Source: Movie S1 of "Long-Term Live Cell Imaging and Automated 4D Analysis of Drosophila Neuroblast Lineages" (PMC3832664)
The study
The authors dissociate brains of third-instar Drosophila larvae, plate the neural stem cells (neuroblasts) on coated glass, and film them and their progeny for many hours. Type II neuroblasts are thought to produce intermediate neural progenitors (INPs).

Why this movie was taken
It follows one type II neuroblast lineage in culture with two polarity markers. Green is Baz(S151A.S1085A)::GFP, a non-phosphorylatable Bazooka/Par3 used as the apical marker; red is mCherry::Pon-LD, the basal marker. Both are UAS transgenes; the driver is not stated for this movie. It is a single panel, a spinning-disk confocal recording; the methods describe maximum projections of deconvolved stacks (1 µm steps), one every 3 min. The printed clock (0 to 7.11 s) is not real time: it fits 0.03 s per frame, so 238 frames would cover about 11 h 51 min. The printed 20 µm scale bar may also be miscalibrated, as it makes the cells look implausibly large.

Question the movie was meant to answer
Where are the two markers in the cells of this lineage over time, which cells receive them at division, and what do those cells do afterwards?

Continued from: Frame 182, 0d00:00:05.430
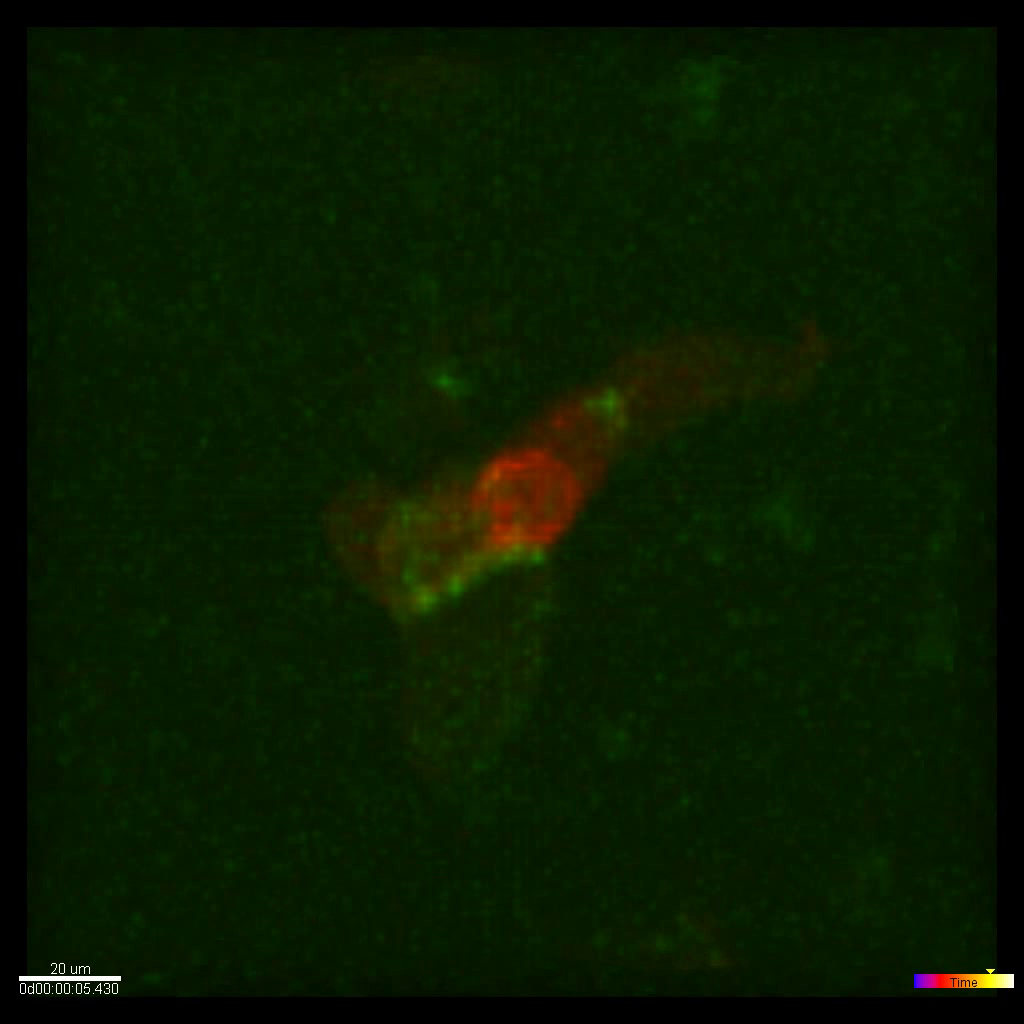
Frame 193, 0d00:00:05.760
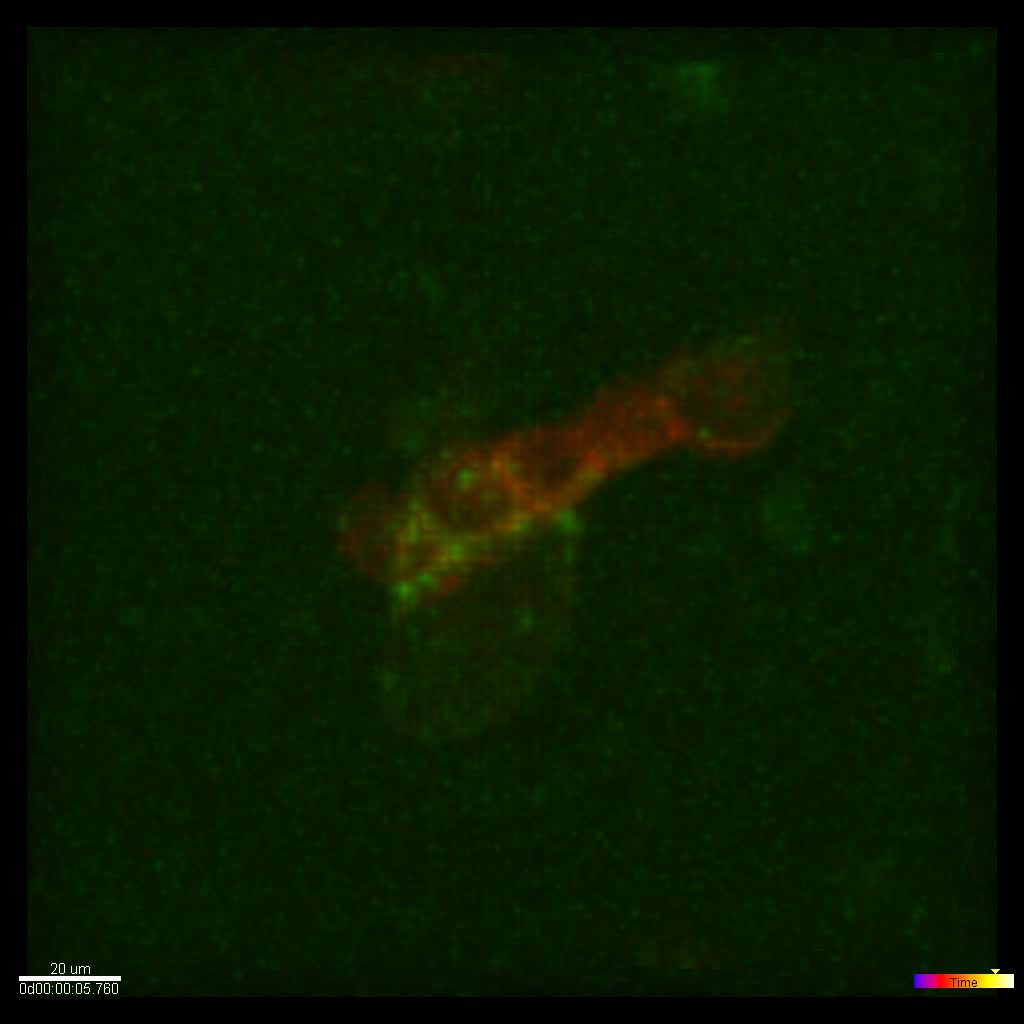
The older presumed INP, at the far end of the chain, rounds up about 3.2 h after its first division and is probably entering another mitosis. This supports its self-renewing identity, since a ganglion mother cell normally divides only once. Its process retracts mostly in the last 6 minutes, while Pon-LD brightens along part of the cortex; faint Baz lies toward the free end, but no clear crescent or furrow has formed. Its Baz contact with the chain cell first broadens from a spot into a bar, then nearly disappears as the cell rounds, probably because the adhesive contact shrinks.

In the newly divided pair, the presumed ganglion mother cell gathers Pon-LD into a bright spot near its sister and the neuroblast about 6 minutes after cleavage; it fades over the next 6–9 minutes. Every earlier division was followed by a similar pulse, though a weak one after the neuroblast's fourth, which strengthens the link to mitotic exit. Dark centres later mark probable re-formed nuclei.

The neuroblast shortens and broadens, with a few coarse Baz puncta but no crescent; earlier puncta dispersed, so mitotic entry remains uncertain.

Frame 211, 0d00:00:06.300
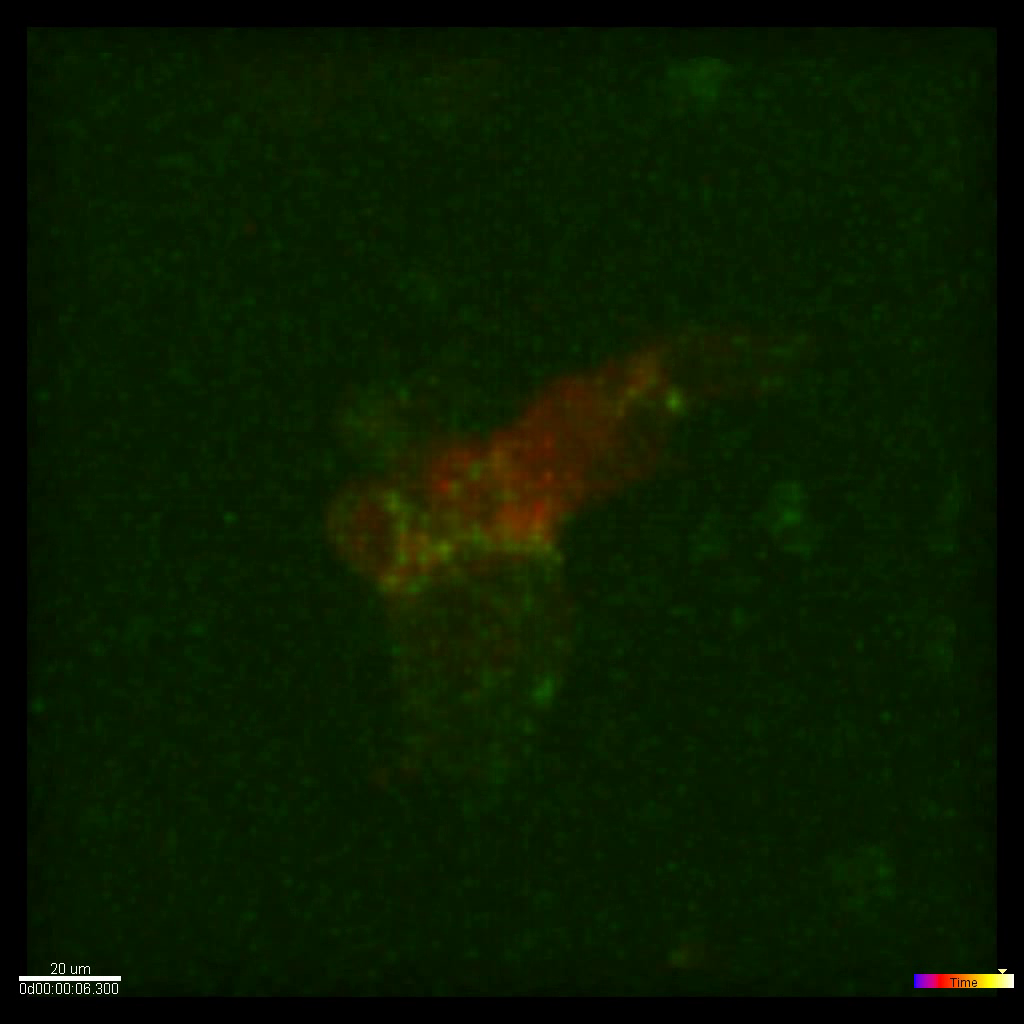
The older INP divides asymmetrically a second time, about 3.4 h after its first division, which strongly supports self-renewal. In the first 9 minutes it becomes a smooth sphere, with Pon-LD in a broad crescent facing the chain and faint Baz on the free side. Within the next 6 minutes it has cleaved: a small daughter beside the chain takes nearly all the Pon-LD, while the faint outer sister is at first compact and then stretches into a long process over the following 20–40 minutes. The axis is reused, so the new presumed ganglion mother cell lies next to the first. Its Pon-LD ring condenses toward its sister 3–6 minutes after cleavage, then fades as Baz clusters build there over the next 20 minutes or so, again suggesting contact retention.

The neuroblast lengthens and narrows, with scattered Baz puncta and one brighter flank cluster but no crescent. It is now about 2.4 h past cleavage, near its last two intervals, so it may be due or slightly late; the previous shortening was not mitotic rounding. Its Baz-lined border with the progeny flattens as they pack closer.

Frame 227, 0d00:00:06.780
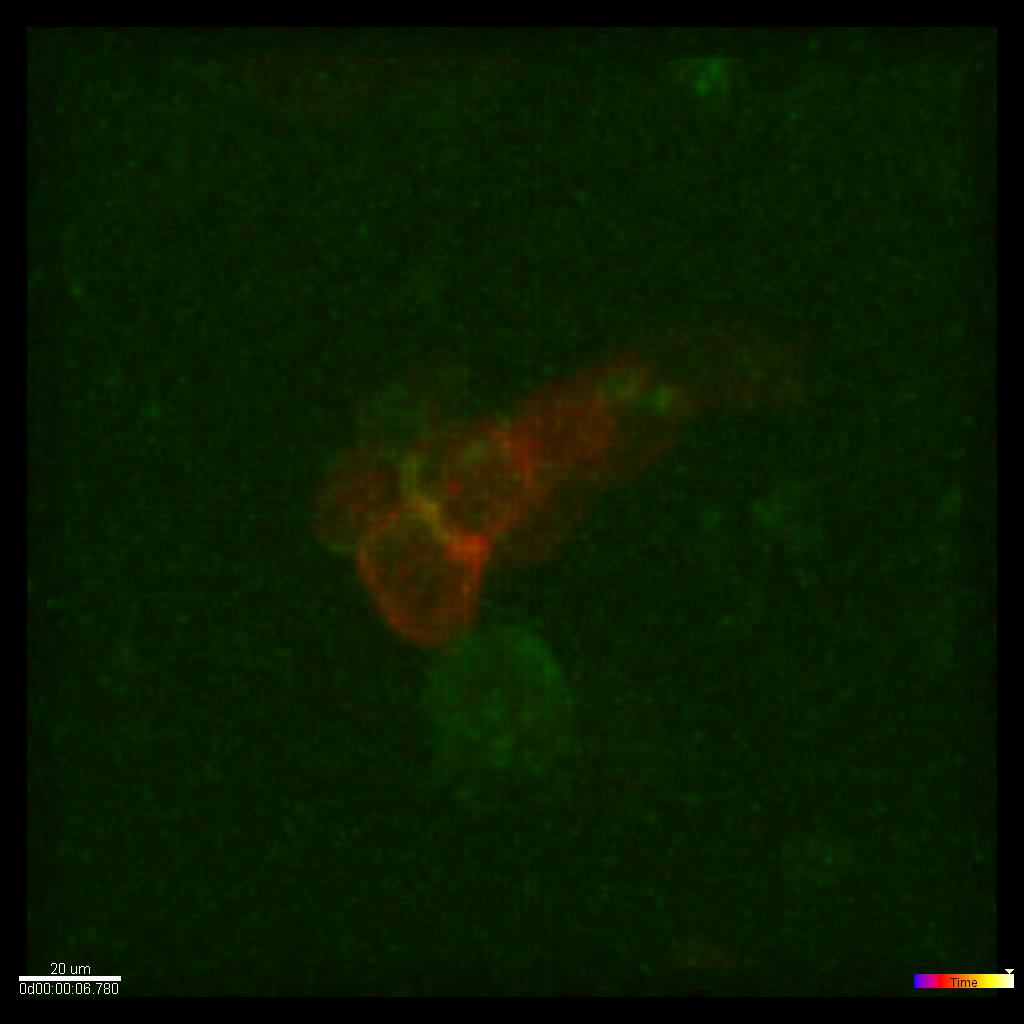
The neuroblast completes its fifth division of the movie, about 3.15 h after the previous cleavage, so its cycle has lengthened again from 2.4 h to near the first interval. For about 15 minutes it stays long, with scattered Baz puncta. It then shortens and becomes smooth and rounded by about 33 minutes, with only faint Baz. Within 6 more minutes, a strong Baz crescent forms at the free pole and Pon-LD gathers on the opposite, progeny-facing flank, slightly tilted from the broad contact. By 6 minutes later it has cleaved along that tilted axis: the daughter takes nearly all the Pon-LD, while the neuroblast keeps diffuse Baz and touches the lineage mainly through this daughter. At cleavage the daughter is about two-thirds the neuroblast's diameter, similar to the second division, so size asymmetry is kept; the neuroblast looks smaller in the final view, probably because it shifted while the stack was taken.

The Baz line that bordered the neuroblast now separates the newborn from its siblings, further supporting retention at contacts. Pon-LD is bright at the corner shared by newborn, sibling and chain. This corner was already bright before cleavage, so it probably includes Pon-LD of the older progeny, and it intensifies as the newborn's basal cortex joins it.

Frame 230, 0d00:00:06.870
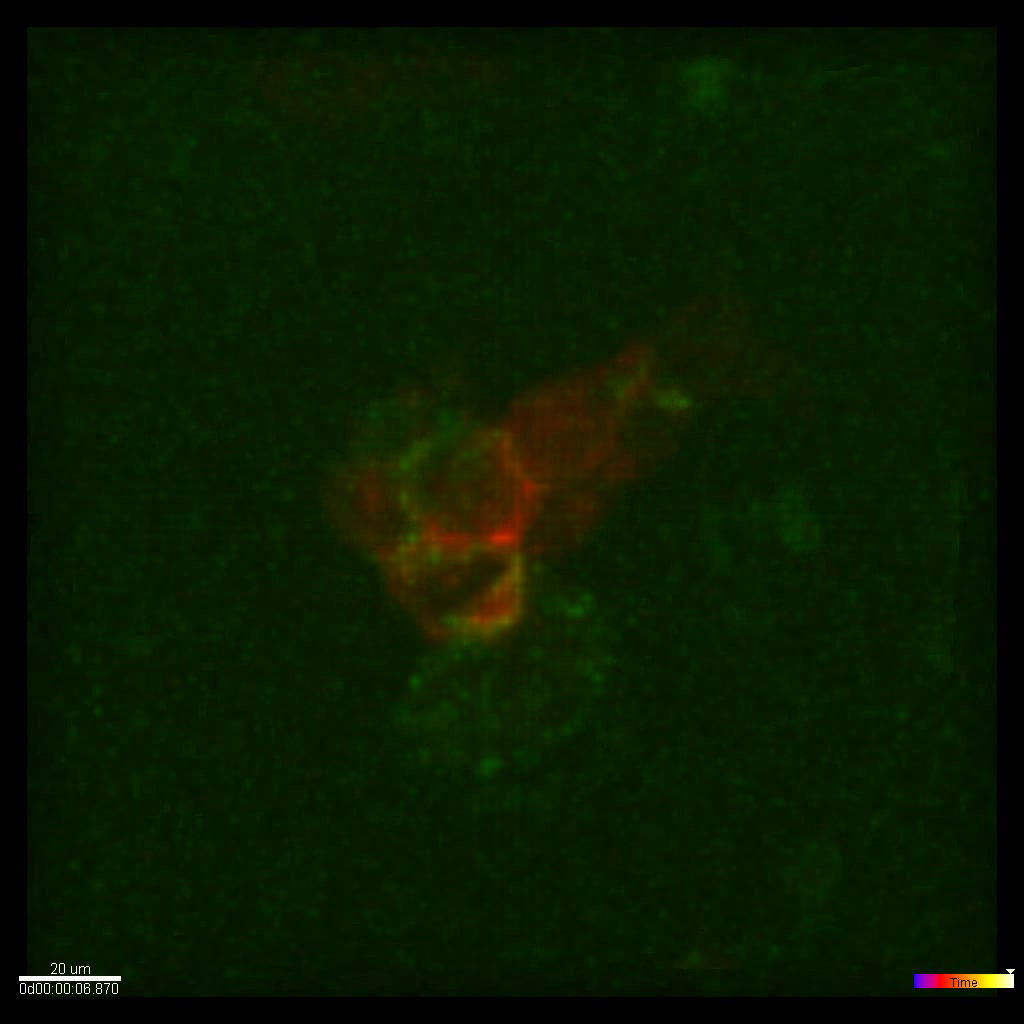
The neuroblast leaves its fifth mitosis and dismantles its polarity. Within about 3 minutes its diffuse Baz resolves into fine puncta, then coarser cortical clusters, as after earlier divisions. The cell broadens as mitotic rounding relaxes, and the daughter flattens against it, so their narrow contact widens. Pon-LD gathers into a patch in the daughter's neuroblast-facing corner over 6–9 minutes, another pulse that fits the former cleavage site. The oblique dark region opening beside it is probably the re-forming nucleus, and Baz appears along this daughter's borders.

The neighbouring sibling becomes nearly circular. Pon-LD strengthens along its newborn- and chain-facing cortex, spreading from the corner that was already bright, while Baz arcs over the opposite flank. It is probably a matured INP approaching mitosis, although that flank also contacts other progeny and no furrow is visible.

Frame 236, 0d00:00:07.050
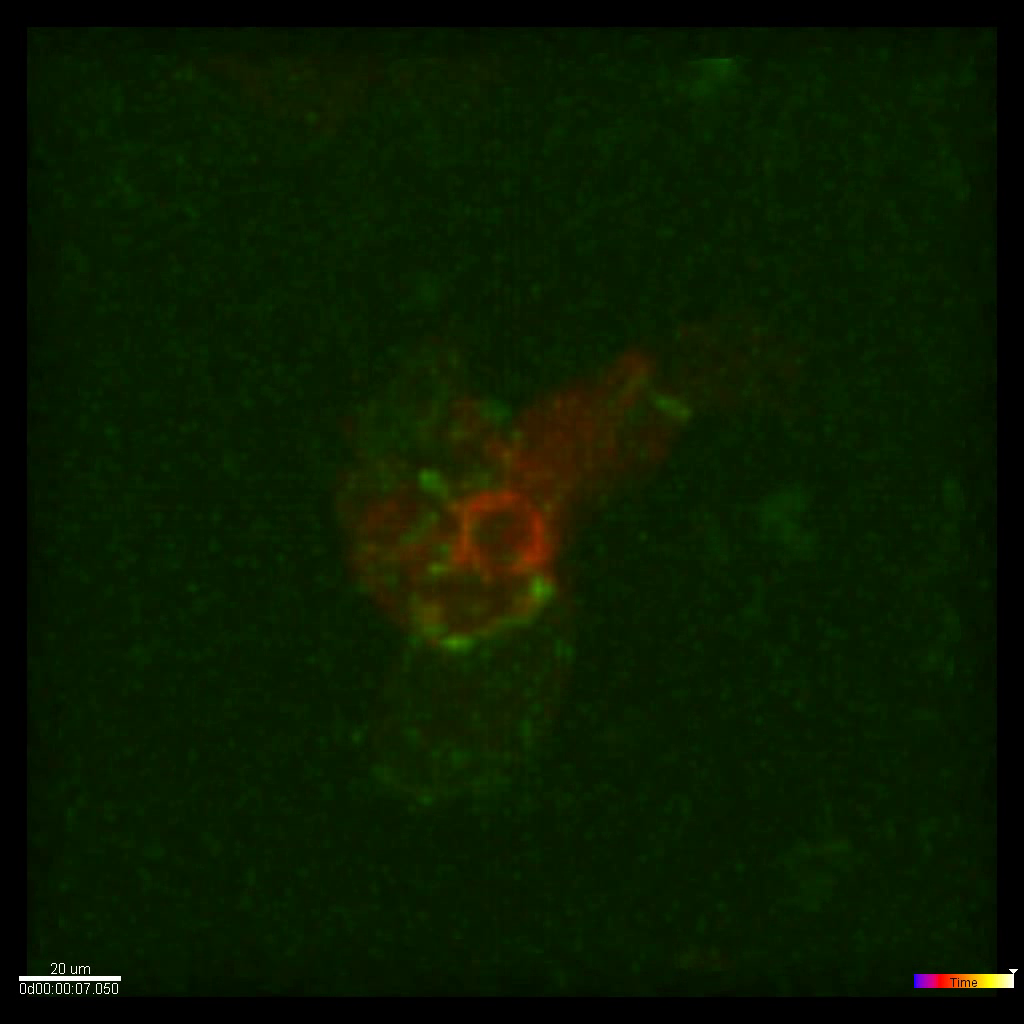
The sibling completes an asymmetric division, confirming that it was in mitosis. For about 6 minutes it stays spherical, with Pon-LD on its newborn- and chain-facing side and Baz on the opposite flank. Cleavage is under way or just complete 3 minutes later, and by 12 minutes a small daughter is ringed by Pon-LD. Its sister retains little Pon-LD and quickly loses its round outline, while Baz clusters appear in that region. They are probably a ganglion mother cell and an INP. The mother could be the neuroblast's third daughter, now about 6 h old and so close to the first INP's timing, or the second INP dividing again after about 2.6 h; crowding hides which. The Pon-LD ring has not condensed into a single spot.

The neuroblast's newborn daughter loses its Pon-LD patch within about 9–12 minutes, while Baz clusters join into a curved band along the neuroblast border, again favouring contact retention. The neuroblast elongates and its puncta fade, as expected entering interphase.

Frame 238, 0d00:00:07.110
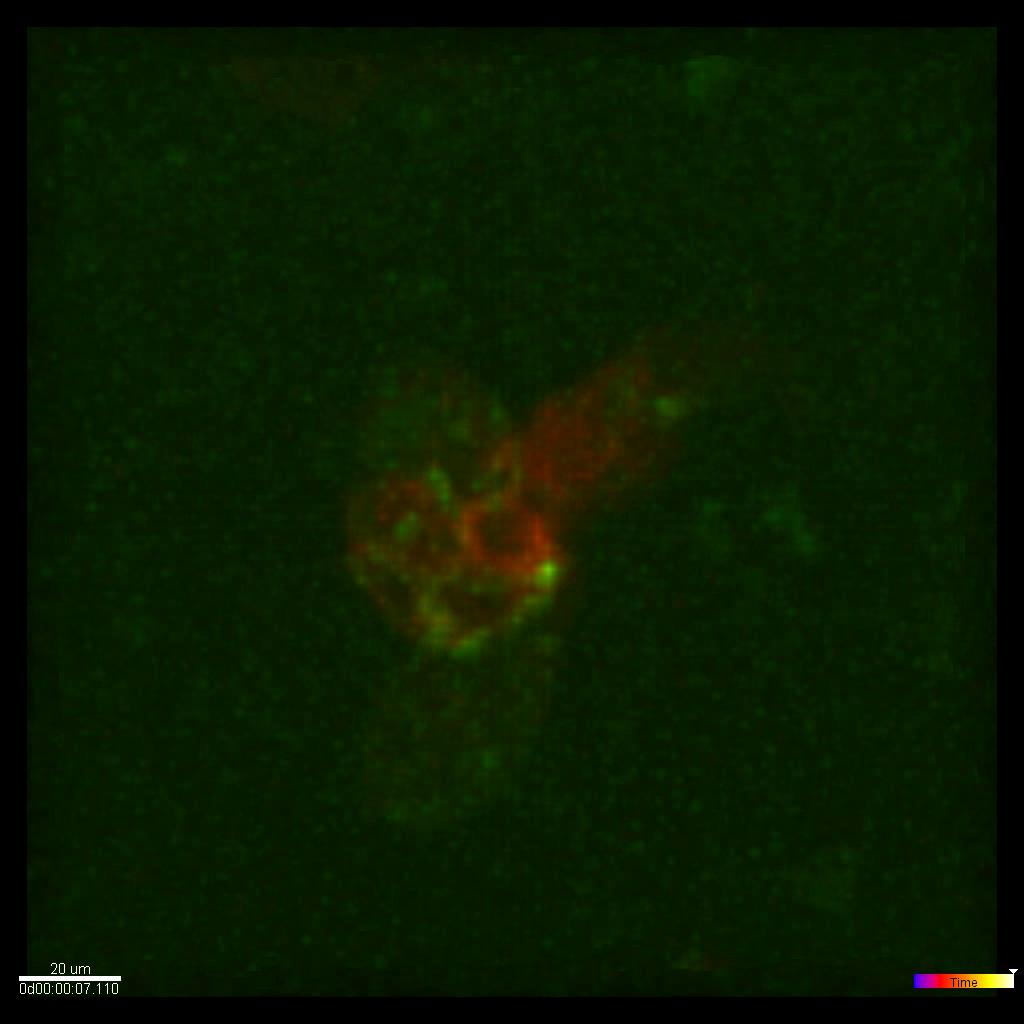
The newborn ganglion mother cell continues leaving mitosis and settles among its siblings. Over 6 minutes its Pon-LD ring dims and becomes uneven, staying stronger on the side away from its presumed INP sister, while the dark centre persists, probably the re-forming nucleus. Pon-LD still forms no compact spot toward the sister, so that pulse is not a consistent feature of mitotic exit, or overlap hides it here.

Baz concentrates at the outer corner where this cell meets the neuroblast's newest daughter, and finer Baz lines outline other progeny borders, again favouring retention at contacts. Near the older INP, the Baz bar shortens toward a spot, perhaps as that contact shrinks. The neuroblast stays elongated, with sparse puncta, as expected in interphase.

Across the movie, each dividing cell gave most Pon-LD to its progeny-facing daughter. The older INP divided twice, but no presumed ganglion mother cell was clearly seen to divide, so those fates remain inferred.

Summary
A type II neuroblast divides unequally because its cortex is polarised in mitosis: apical Par proteins exclude basal fate determinants, which pass to the smaller daughter. Real times below assume 3 min per frame. This neuroblast divided five times, at about 0.05, 3.3, 5.7, 8.1 and 11.25 h, so its cycles lasted about 3.25, 2.4, 2.4 and 3.15 h. Each time it had a Baz crescent at one pole and gave most Pon-LD to a daughter at the other, always on the progeny side once progeny existed. It then lost the crescent, broke its Baz into puncta and elongated.

The first daughter stayed stretched and without a stable pole for about 6 h, at first holding the neuroblast through a process left behind as its body moved away. It then rounded and divided asymmetrically at about 6.45 h. Its Pon-LD-poor daughter repeated this at about 9.85 h, as expected of a self-renewing INP. Other progeny divided at about 9.05 and 11.6 h. The cells cycled independently but stayed attached, building a compact lineage in which Baz lined many contacts.

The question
The movie answers this partly. Marker location in mitosis and inheritance are clear: Baz and Pon-LD occupy opposite poles (clock 0.000), and the progeny-side daughter takes Pon-LD (3.420), while the neuroblast keeps weak Baz. INP mitoses follow the same pattern (clock 3.750–3.870, and again from 5.760). Between divisions both markers lose their poles, and Baz collects at probable contacts (4.200, 7.110).

The neuroblast and first presumed INP divide again, which supports self-renewal. Later fates are less certain: crowding hides which progeny divided at about 9.05 and 11.6 h, no presumed ganglion mother cell clearly divides, and there are no identity markers.

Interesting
1. Baz lines form between progeny within minutes of birth and follow changing contacts. They may mark adhesive junctions that hold the lineage together, or the mutant's resistance to Par-1 removal. In epithelia Baz sits with E-cadherin, and blocking its phosphorylation by Par-1 misplaces junctions (PMC9290619). I am fairly confident of the pattern, not the cause. Compare wild-type Baz with an E-cadherin marker, then deplete E-cadherin.

2. Pon-LD condensed near the sister cell within about 9 minutes of eight of the nine divisions, then faded; the spot was weak after the neuroblast's fourth division and absent or hidden after the last progeny division. It may collect at the former cleavage site. In other neuroblasts the midbody and membrane extensions mark the interface with the newest daughter (PMC6138640). Confidence is moderate. Film it with midbody and membrane markers at shorter intervals.

3. The first presumed INP retracted its process before mitosis, regrew it afterwards, and twice placed its Pon-LD-rich daughter toward its siblings. Contact or a retained centrosome may set this axis, as the last-born daughter and centrosome-dependent cues do for neuroblasts (PMC6138640). The repetition is clear, but it covers only one cell. Ablate the neighbour, or separate the cells, and track centrosomes.

